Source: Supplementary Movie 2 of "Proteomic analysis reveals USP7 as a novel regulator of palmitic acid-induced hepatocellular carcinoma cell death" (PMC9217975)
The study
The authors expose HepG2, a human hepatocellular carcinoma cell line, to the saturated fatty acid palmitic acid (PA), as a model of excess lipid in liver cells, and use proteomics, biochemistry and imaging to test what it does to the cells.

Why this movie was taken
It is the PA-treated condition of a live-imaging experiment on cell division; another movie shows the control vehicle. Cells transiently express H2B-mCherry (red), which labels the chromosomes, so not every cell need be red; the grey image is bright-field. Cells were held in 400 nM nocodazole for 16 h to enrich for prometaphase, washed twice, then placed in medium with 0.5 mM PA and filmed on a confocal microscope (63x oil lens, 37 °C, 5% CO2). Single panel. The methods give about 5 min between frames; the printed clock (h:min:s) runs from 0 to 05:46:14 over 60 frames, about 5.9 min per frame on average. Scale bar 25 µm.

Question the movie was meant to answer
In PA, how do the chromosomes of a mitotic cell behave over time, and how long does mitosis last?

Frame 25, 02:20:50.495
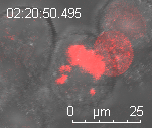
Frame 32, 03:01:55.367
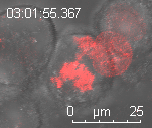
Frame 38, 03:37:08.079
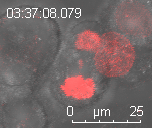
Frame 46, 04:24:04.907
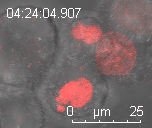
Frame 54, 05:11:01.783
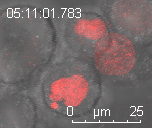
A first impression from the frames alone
Sister separation is very slow, then speeds up around the time the midzone chromatin breaks in two. Seen: the sets are about 12 µm apart at 182 min, roughly 14.5 µm at 205 min, about 17 µm at 217 min, about 19 µm at 223 min and about 21 µm at 235 min, then nearly stop. The later part is about twice as fast as the earlier part, and the midzone fragment becomes two pieces between 223 and 235 min. Known: human anaphase usually covers most of its distance in minutes. The neighbour's sets reached about 11 µm within two frames of splitting. Inference: a chromatin tether may have restrained spindle elongation until it yielded. Weak elongation forces or light damage are alternatives, and spindle tilt could distort the projected distances because the upper set comes into focus during this period.

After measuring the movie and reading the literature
Chromosome speed-up came with late cell stretching
In one fat-treated liver cancer cell the chromosomes first parted at an ordinary pace, crept while the cell stayed round, then moved apart faster as the cell stretched about 40 minutes later, a speed-up that began before the stray chromatin between them was seen in two pieces.

First, the limits: this is one cell in one plane at 5.9 min per frame. The tests that would settle cause (3D pole tracking, cutting the midzone chromatin, more palmitate cells) could not be run.

The first reader saw two chromosome sets part slowly, then faster around the time the chromatin between them broke, and suggested a tether that yielded. The speed change is present: 0.09 µm/min in frames 34-37 and 0.22 in frames 37-41. The lower set alone also speeds up. Single steps are noisy, and the upper set brightens abruptly at frame 39, so focus or tilt may exaggerate the largest step.

The description is incomplete. The plate was single at frame 29 and the sets were about 12.6 µm apart at frame 32. The single timed control anaphase took about three frames to reach 14.6 µm and then settled. The cell made an ordinary first separation, slowed, and then moved again.

The order of events goes against a visible tether. Red signal joining the fragment to the upper set is gone by frame 34, before the slowest steps. The fragment does not lengthen as the gap widens. It is clear of both sets at frame 38 and is first seen in two pieces at frames 40-41, after acceleration began. A thread too thin or too faint to see remains possible.

Cell shape fits better. The cell looks round to frame 36, its upper pole bulges at 37, and it is elongated at 38 and waisted from 39. Measured at the equator, the right edge is unchanged through frame 37, unreadable at 38-39, and about 5 µm further in from frame 40. The furrow is thus measurable only after speed-up began, so polar elongation is the closer match. Whether the lengthening cell carries the sets, or the spindle pushes the cell out, is untested.

Shape change came about 40 min after the split, against about 11-16 min by eye in one control cell and within 15 min in HeLa. Faster shape change after furrow specification is known, as is delayed furrowing after chromosome-tip damage. Light damage, nocodazole, stray chromosomes, cell size and palmitate cannot be separated. The second palmitate anaphase in view parted promptly; the other palmitate movies contain no usable anaphase.

The paper's Fig. 5A shows this cell and marks the midzone chromatin as lagging chromosomes. It does not report separation speed, elongation or furrow timing in the passages and figures read. It is a single example of known late-anaphase behaviour, of low interest.

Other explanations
Chromatin tether that yields (about 12%). FOR: chromatin lies between the sets and is in two pieces during the fast phase. AGAINST: visible contact with the upper set ends at frame 34, before the slowest steps; the fragment is not stretched; it is clear of both sets by 38; it is first seen as two pieces at 40-41, after speed-up began. A thin, H2B-poor, out-of-plane or below-display thread is not excluded. 

Projection or focus as main cause (about 15%). FOR: upper-set brightness jumps at 38-39 and a tilted axis could turn into the plane. AGAINST: the lower set also speeds up and the outline changes. Rotation of the whole axis would move both sets, so it is not fully excluded. 

Weak elongation forces or general PA slowing (about 8%). AGAINST: the first 12 µm is not slow, and the other PA cell separated promptly; the PA effect on speed is untested. 

Cause of the lateness is unresolved: light or DNA damage (chromosome-tip damage delays furrowing to 65 +/- 17 min in PtK2, PMC2928297), uncongressed chromosomes, nocodazole carry-over, large cell size, or PA.

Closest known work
Nearest: PMC8490981 (opened, passages): HeLa cells elongate from anaphase onset and change shape faster after furrow specification. Same: two-step shape change. Differs: minutes rather than about 40 min, cell shape rather than set distance, no PA. 
PMC2928297 (opened, passages): damaged chromosome tips delay furrow formation to 65 +/- 17 min in PtK2. Same: long furrow delay after separation. Differs: laser damage. 
PMC1853238 (opened, passages): Plk1 inhibition leaves anaphase A but blocks anaphase B and cytokinesis. Same: early separation uncoupled from later elongation. Differs: inhibitor. 
PMC4718638 (opened, passages): anaphase bridges rarely break and attached fibres lengthen; argues that a single bridge is a weak brake. 
PMC9302971 (opened, passages): KIF22 mutants separate, recongress, separate again; here distance never clearly reverses. 
Left as new: only one PA-treated HepG2 example.

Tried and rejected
Tether tested by event order and fragment length (not supported). Stage drift and field-wide jumps tested by phase correlation and neighbour comparison. Threshold range 35-65 tried; lower set tracked alone. Automatic cell edges tried: equator usable except frames 38-39, upper edge unstable at 34-38, lower edge unusable. Movies 3 and 4 viewed at every second frame for more anaphases: none usable. Searches on palmitate and anaphase, bridges and elongation, and HepG2 delayed cytokinesis gave no matching report.

